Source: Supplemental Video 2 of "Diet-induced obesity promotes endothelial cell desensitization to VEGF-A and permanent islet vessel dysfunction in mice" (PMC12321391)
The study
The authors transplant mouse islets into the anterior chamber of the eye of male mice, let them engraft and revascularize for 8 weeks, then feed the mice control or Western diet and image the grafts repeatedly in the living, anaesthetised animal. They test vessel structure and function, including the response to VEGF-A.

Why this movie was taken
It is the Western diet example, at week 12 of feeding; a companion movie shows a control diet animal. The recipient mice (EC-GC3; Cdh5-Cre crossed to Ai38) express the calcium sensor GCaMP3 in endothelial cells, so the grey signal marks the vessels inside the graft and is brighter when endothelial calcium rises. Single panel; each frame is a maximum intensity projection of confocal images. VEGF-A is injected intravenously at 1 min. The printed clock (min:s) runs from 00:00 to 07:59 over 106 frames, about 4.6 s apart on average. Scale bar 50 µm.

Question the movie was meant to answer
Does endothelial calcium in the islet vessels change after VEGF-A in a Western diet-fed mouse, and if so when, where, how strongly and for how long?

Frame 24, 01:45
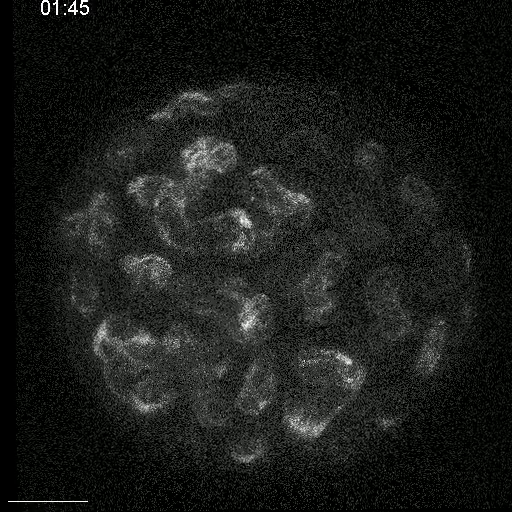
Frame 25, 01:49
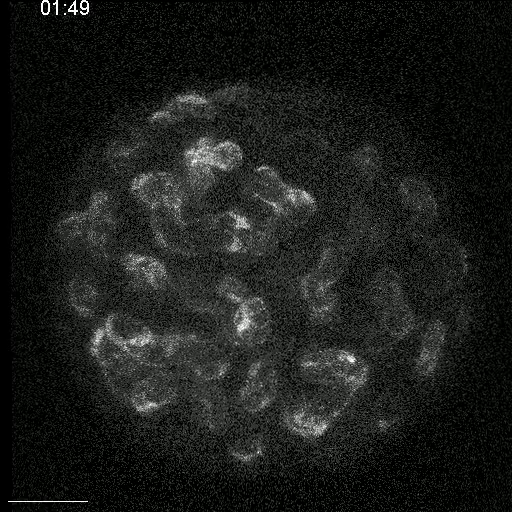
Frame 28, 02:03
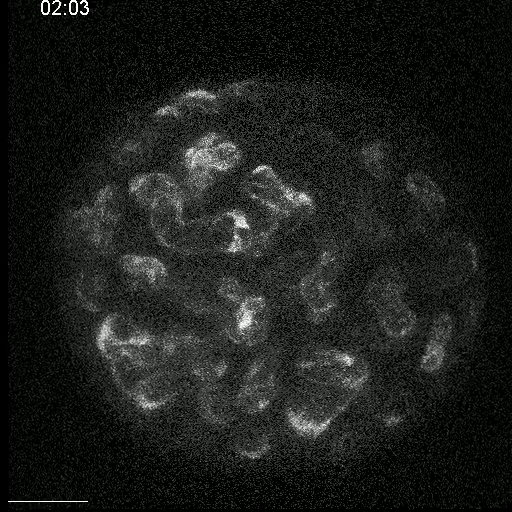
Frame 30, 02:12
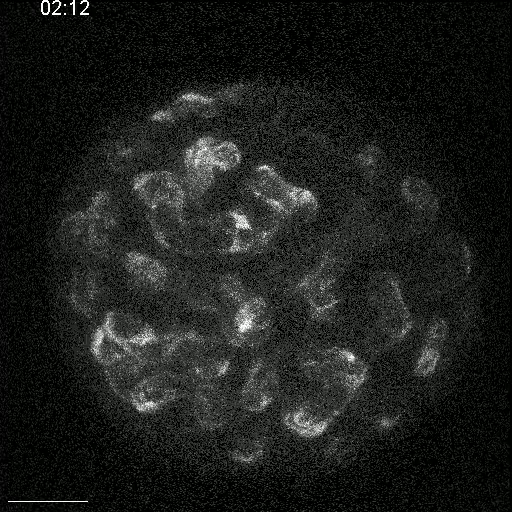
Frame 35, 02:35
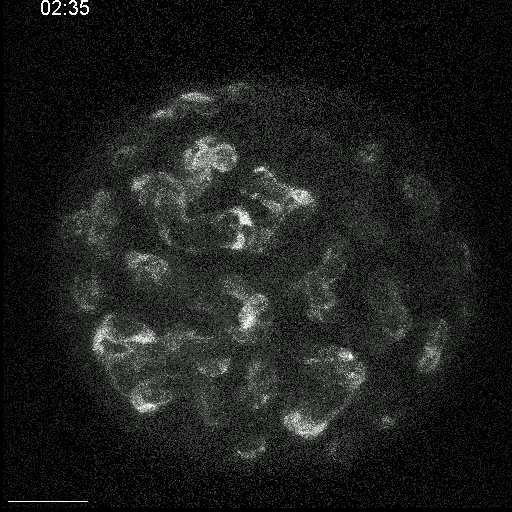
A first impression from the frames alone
One wall cell or small group keeps gaining calcium for a minute after its neighbours decline. Frames and notes: the crescent's upper wall climbs from about 65% above rest at 01:49 to about 165% at 03:39–03:43, while the graft-wide signal has been falling since about 02:50. The facing side of the same closed outline and the rest of the curving vessel stay much dimmer, at about 30% earlier in the response. The signal seems to extend along the arc of the lumen at 03:39–04:06 and then contracts to a compact patch by 04:43. The same blood passes all these walls, so delivery alone does not explain it. Inference: a cell with more VEGFR2, slower receptor shut-off or stronger calcium entry, perhaps a tip-like or branch-point cell, with weak calcium coupling to its neighbours.

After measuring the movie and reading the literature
One vessel wall patch responds a minute late
After VEGF-A, one small patch of vessel wall in a mouse islet graft keeps gaining calcium for about a minute after most of the graft has begun to fall, but late patches also occur elsewhere in this graft and are more frequent in the control-diet movie.

The observation holds for one crescent in one graft. After VEGF-A the whole graft peaks at 155 s and by 03:39-03:43 has slipped from 46% to 36% above rest, while the upper crescent climbs from about 91% (01:49) to 174% and peaks near 255 s. Its left arc, at 15-19% until 02:53, brightens from about 03:20 to 04:20 and fades, leaving a compact patch.

It is unlikely to be an artefact. The eye moved during part of the event, but the arc began before the largest sideways displacement and faded while that persisted. The registered crescent window shows no local shift through f64. Z-motion cannot be tested in a projection, though the stack is 140 um deep. Clipping softens the junction's peak time, not the arc's.

The description needs trimming. There are at least three domains: a lower wall that responds as strongly but peaks at 182 s, a junction that lasts longest, and an arc with a late pulse on at about 200 s and off at about 274 s over roughly 20 um. The crescent is not the most persistent site; a central spot stays high until about 380 s.

The counts speak against anything special. Of 315 responding boxes, 29 peak at least 45 s late, and 18 of those lie outside the crescent; 5 of 8 late pulses are off its arc. The control-diet movie has more: 132 of 670 late and 28 of 670 late pulses. With one animal per diet, this says only that the feature is not absent from control.

The simplest account is ordinary local variation in response timing. That each domain is one or a few cells is inferred. VEGFR2 level, receptor shut-off, calcium entry, tip identity and coupling are untested, and projection overlap could make separate vessels look like one lumen. Recruitment of the arc by the junction is possible, but the far end of the arc rises as early as the junction, so no ordered spread is seen.

The paper reports diverse segment responses in Western diet animals, and Figure 2D plots a double-humped and a late-falling trace. Its regions are long hand-drawn segments, so a late patch within a wall is not shown; Figure 6 and Supplemental Figure 3 do not add it. The nearest paper opened describes clusters of differing acetylcholine sensitivity and a 20 s delayed neighbour response in arteries; obesity alters such clusters. What remains new is one modest VEGF-A example in a living islet graft.

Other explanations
1. Motion, tilt or z-drift (about 7%).
For: registration margins reach 28 px at f54-61, overlapping part of the event.
Against: the arc begins at f45 with x-margins near 0 (although the lower margin was already 9-11 px and reached 16-22 px at f48-51), and it falls at f59-61 while the x-margin is still 21-24 px or more. After registration the crescent window shows no local shift from f1 to f64 and 1 px at most later, with pattern correlation 0.92-1.0. The stack is 140 um deep. Z-motion itself cannot be tested from a projection.
2. Projection overlap of walls at different depths (about 35% as a contributor). Not testable. It would undo 'same lumen' and 'neighbours', not the late time course.
3. Spread from junction to arc as trigger (about 25%).
For: the junction's second rise precedes most of the arc by about 20-30 s.
Against: the far left end rises at 178 s, as early as the junction, so there is no ordered wave.
4. Late local change in delivery or flow (about 10%). Onset argues against slow arrival; later flow was not measured.
5. Noise or clipping (under 3%): the unclipped arc rises 5-7 baseline SD; 28 of 314 unclipped boxes are late.

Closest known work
Nearest that I opened: PMC4836367 (passages): clusters of artery endothelial cells of differing acetylcholine sensitivity, with a neighbour responding about 20 s after IP3 release. Same: local clusters, delayed neighbour response. Differs: acetylcholine, artery, ex vivo. What is left as new is only one example with VEGF-A, in a living islet graft.
- PMC12321391 (source): same data; variation between segments, not within a wall.
- PMC7538703 (passages): obese rats have fewer, larger sensory clusters; neighbour communication unaltered. Differs: rat artery, acetylcholine.
- PMC4720519 (passages): Vegfr2-dependent oscillations in one or two neighbouring zebrafish cells. Differs: embryo, endogenous VEGF, repeated spikes.
- PMC6374405 (passages): Vegfa-driven oscillations need tmem33 in zebrafish.
- PMC12621180 (abstract only): agonist-specific populations in arteries and veins.

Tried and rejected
- Uniqueness: rejected. 18 of 29 late boxes are outside the crescent, and 5 of 8 late pulses are off its arc.
- Western diet specificity: rejected for these two movies. Late boxes 29/315 here against 132/670 in control; late pulses 8/315 against 28/670. Relative duration spread 0.34 and 0.33. One animal each; no statistics between diets.
- Travelling wave along the arc: not found.
- Lateral motion as main cause: rejected. Z-motion not testable.
- Ratio maps are spurious at the graft rim, so the final count used an eroded interior. Some control-movie late boxes could still reflect drift or dim signal; that movie was not checked patch by patch.
- First registration attempt failed on a library option.
- Ten searches, openly licensed papers only; absence from print is not proven.

